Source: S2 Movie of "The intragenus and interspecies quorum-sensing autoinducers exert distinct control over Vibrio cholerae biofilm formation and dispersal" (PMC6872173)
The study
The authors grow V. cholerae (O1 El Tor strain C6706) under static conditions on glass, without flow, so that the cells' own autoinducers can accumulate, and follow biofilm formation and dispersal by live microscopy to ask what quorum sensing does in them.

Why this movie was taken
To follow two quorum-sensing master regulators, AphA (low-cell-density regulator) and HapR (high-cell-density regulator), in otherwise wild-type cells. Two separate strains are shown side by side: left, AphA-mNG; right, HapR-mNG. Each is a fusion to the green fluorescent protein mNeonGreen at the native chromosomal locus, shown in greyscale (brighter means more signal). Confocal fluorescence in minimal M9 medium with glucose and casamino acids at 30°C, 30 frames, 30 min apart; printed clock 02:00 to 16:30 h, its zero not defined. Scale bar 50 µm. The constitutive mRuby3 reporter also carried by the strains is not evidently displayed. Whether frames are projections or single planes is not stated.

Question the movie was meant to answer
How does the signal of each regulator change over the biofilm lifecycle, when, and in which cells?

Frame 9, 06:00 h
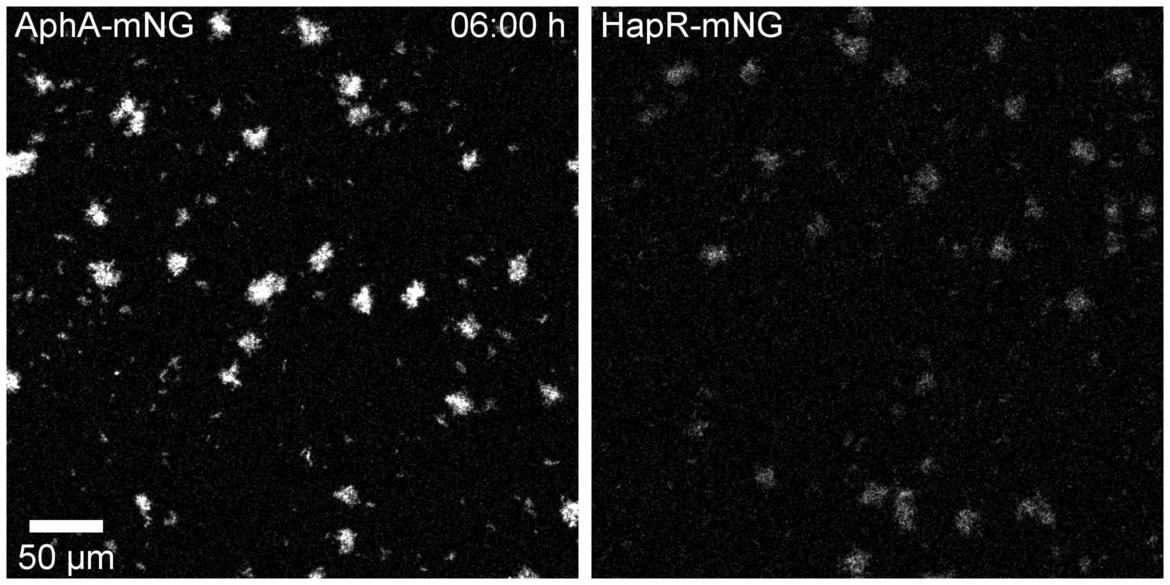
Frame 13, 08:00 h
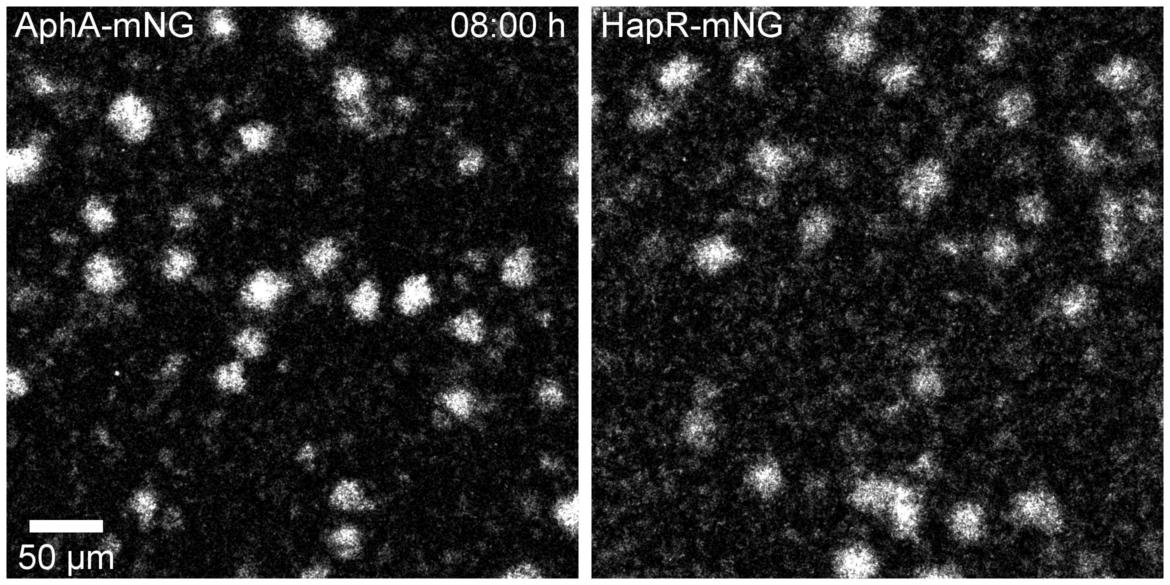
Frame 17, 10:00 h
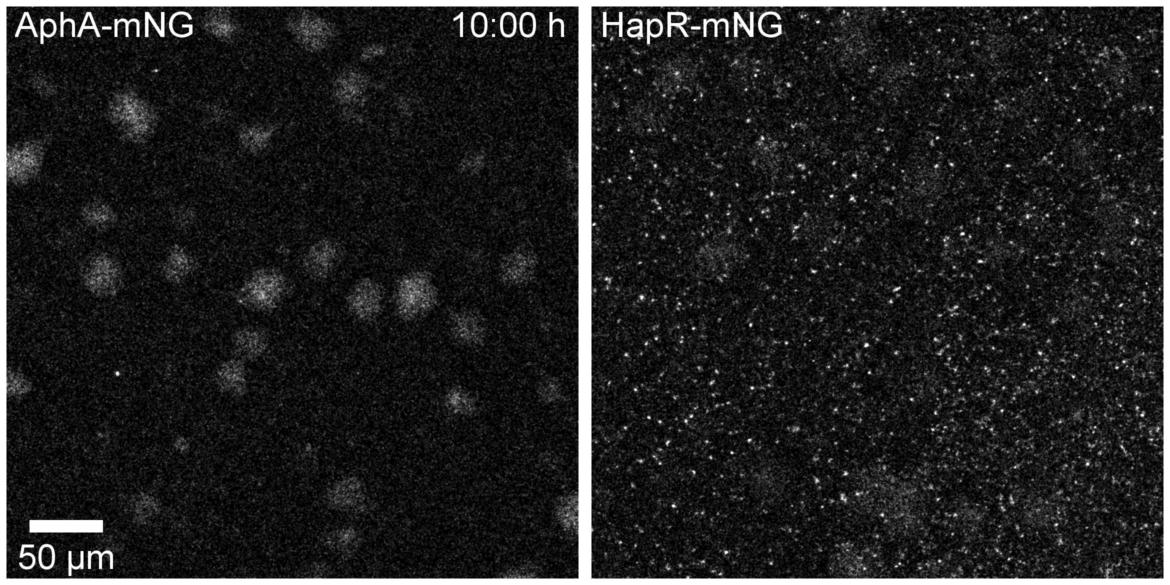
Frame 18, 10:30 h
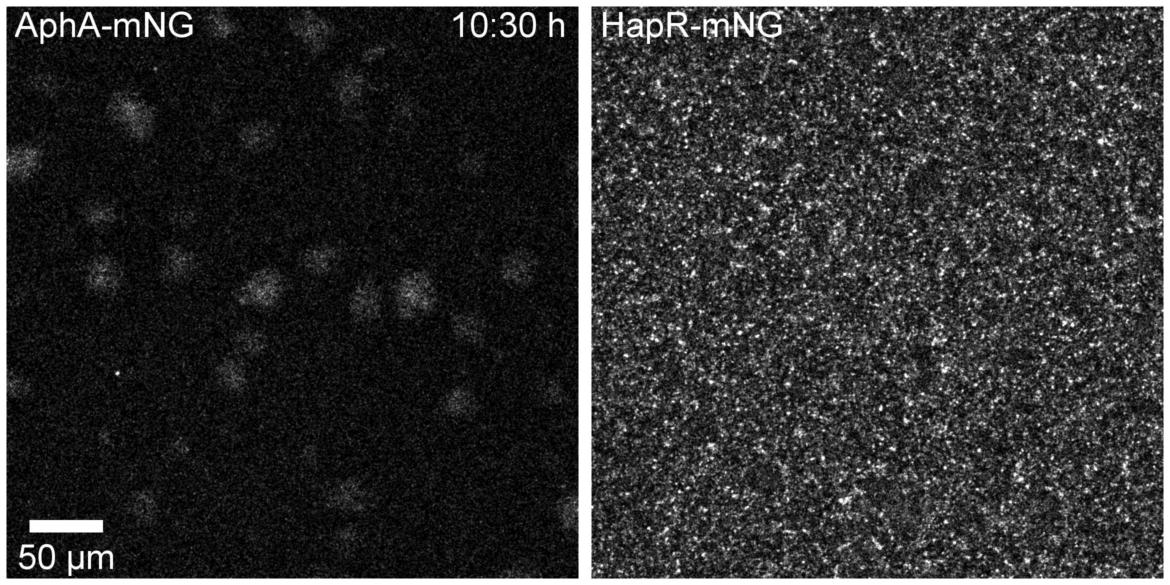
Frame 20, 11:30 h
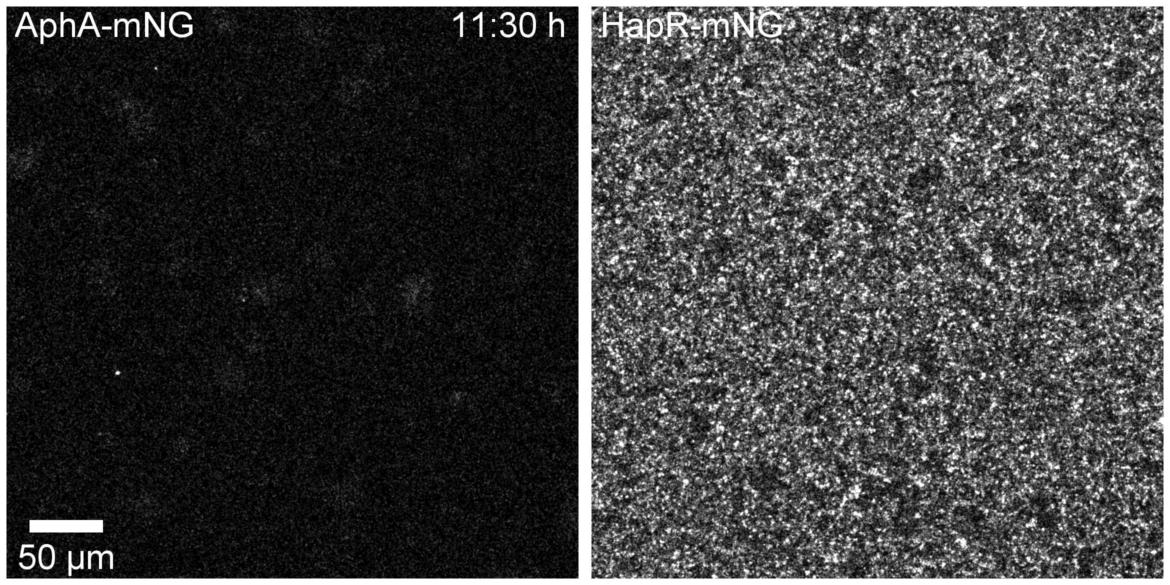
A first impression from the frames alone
HapR signal fades outside biofilms too: a field-wide dim interval before the bright HapR-rich population appears. Seen: at 07:30 many loose, elongated HapR-positive cells lie between clusters. They blur into haze by 08:00-08:30, and this inter-cluster signal is mostly gone by 09:00-10:00, while clusters fade too. A different-looking set of sharp, much brighter spots then appears, and the field is full by 10:30. AphA clusters and inter-cluster AphA also fade over 08:00-10:00. The notes treat the HapR loss as a biofilm event, but it seems to be shared by surface cells outside clusters. Inference: a whole-chamber change, such as oxygen depletion that stalls mNeonGreen maturation and later eases, a metabolic transition, or cells shading the glass, could act on both fusions at once. Missing maturation alone cannot remove mature protein: HapR drops about nine tenths in two hours while cluster footprints barely change, so dilution by growth within clusters also looks insufficient. Proteolysis, cell exchange or optical loss would be needed.

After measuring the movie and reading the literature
Tagged-protein glow fades outside clusters too
In one static cholera culture per tagged regulator, the glow faded both in clusters and at the cell patches lying between them before bright free cells filled the view; the cause is untested, but oxygen shortage stopping new glow while old tagged protein is lost fits best.

The movie follows AphA and HapR, each fused to mNeonGreen, in one field per strain. The first reader saw HapR dim outside clusters as well as inside, before a bright free population filled the view. What follows separates what is seen from its cause, which this material cannot test: there is no oxygen reading, no protein measurement and no red channel for loose cells.

Seen: patches between clusters dim. By 09:00, 174 of 175 HapR patches are dimmer than at 07:30 and 150 are below half; AphA is slower, 63 of 153 below half at 09:00 and 144 at 10:00. Clusters also dim: by 10:00 all 26 HapR and all 24 AphA clusters are below half. Sharp bright cells then multiply, 355 peaks at 10:00 and 1108 at 10:30.

Against the reader: total light between clusters does not disappear. It rises to 08:30 and stays above its 07:30 value, because gaps fill with haze. Much haze may be nonspecific, since the AphA strain shows it too. Matrix-less cells in the brightfield movie change from patches to an even crowd at this time. Dimming and mixing of loose cells therefore cannot be separated. The patches are places, not tracked cells.

Within clusters the evidence is firmer. Brightfield wild-type clusters, in other wells, hold their darkness to 09:00. Fig 3D shows HapR falling over 40% relative to mRuby3 between 7.5 and 8.5 h while mRuby3 barely drops. The paper plots this without discussing it in the passages read, and segmented only biofilms, so the loose-patch fading is unreported there.

The nearest paper says that fluorophore signals decline in V. cholerae biofilms before maturity, attributes this to low oxygen, and finds hapR messenger rising with maturity. The first reader rightly said stalled maturation cannot remove mature protein; turnover can, as HapR is a protease substrate in vitro and its relative SmcR has an 18 min half-life. Stalled maturation plus turnover is my preferred reading, at about 55%. Weak points are that AphA should fall anyway, that the two fusions fade at different rates, and that the late brightening needs oxygen return or new arrivals.

A real, transient fall of HapR protein remains possible. What is left as new is small: in this movie the fading extends to patches outside clusters. Mainly it cautions against reading mNeonGreen after about 7.5 h here as regulator abundance.

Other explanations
1. Genuine fall of HapR protein (proteolysis or less synthesis at growth arrest), remade in free cells: about 22%. FOR: mNG/mRuby3 falls; proteases known; rates differ between fusions. AGAINST: hapR mRNA rises with maturity; a constitutive mNG declines too.

2. Cell departure or mixing, cells keeping their HapR: about 15% as main cause, and likely a large part of the loose-patch change. FOR: area total does not fall, gaps fill while patches empty; vpsL patches homogenise. AGAINST: clusters fade while brightfield clusters persist and mRuby3 holds; the brightest cells dim rather than move intact (99.9th percentile 225 to 90 by 09:00).

3. Shading, focus, bleaching or gain: about 5%. AGAINST: mRuby3-normalised fall; HapR field bright again at 10:30. The speck check only excludes a gross gain loss, in the AphA panel.

4. Dilution by growth: about 3%. AGAINST: brightfield cluster darkness flat 08:00-09:00.

The later sharp cells may be newly matured residents or arrivals from above; 30 min sampling cannot tell.

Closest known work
NEAREST: PMC11275835 (opened). Same: V. cholerae biofilms grown so that autoinducers accumulate; fluorophore signals decline before maturity, attributed to low oxygen; constitutive mNG and mScarlet; hapR mRNA rises. Differs: no AphA/HapR fusions, no loose cells, no later bright population. I read text and legend, not the S1A image. LEFT AS NEW: only that patches between clusters fade in step with clusters in this movie, and that the bright population follows.

PMC6037777 (opened): E. coli flow biofilms; GFP and mCherry stop tracking biomass when oxygen falls, then dilute. Differs: organism, flow, constitutive reporters.

PMC5750401 (opened): HapR cut by ClpPA/Lon in vitro; SmcR half-life 17.7 min at 30 C. No HapR time course in biofilms in passages read.

PMC12977469 (opened): ClpAP degradation of SmcR tunes QS transitions; not biofilm imaging.

PMC7768729, PMC8079147 (opened by keyword): dispersal work; no matching HapR fluorescence result in passages read.

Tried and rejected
First far-field masks included label pixels, contaminating percentiles; repeated with labels excluded. Patches first chosen at 07:30, their own peak, could fade by regression to the mean; re-chosen at 07:00 and counted, result held. First speck search returned only label letters; the repeat gave a clipped speck, so it is weak. S1 was tested for emptying between clusters in the dim interval: none seen, but halos and different wells make this only supportive. Single cells not tracked (30 min steps). Searches for transient HapR loss in static biofilms or low oxygen found no such report.

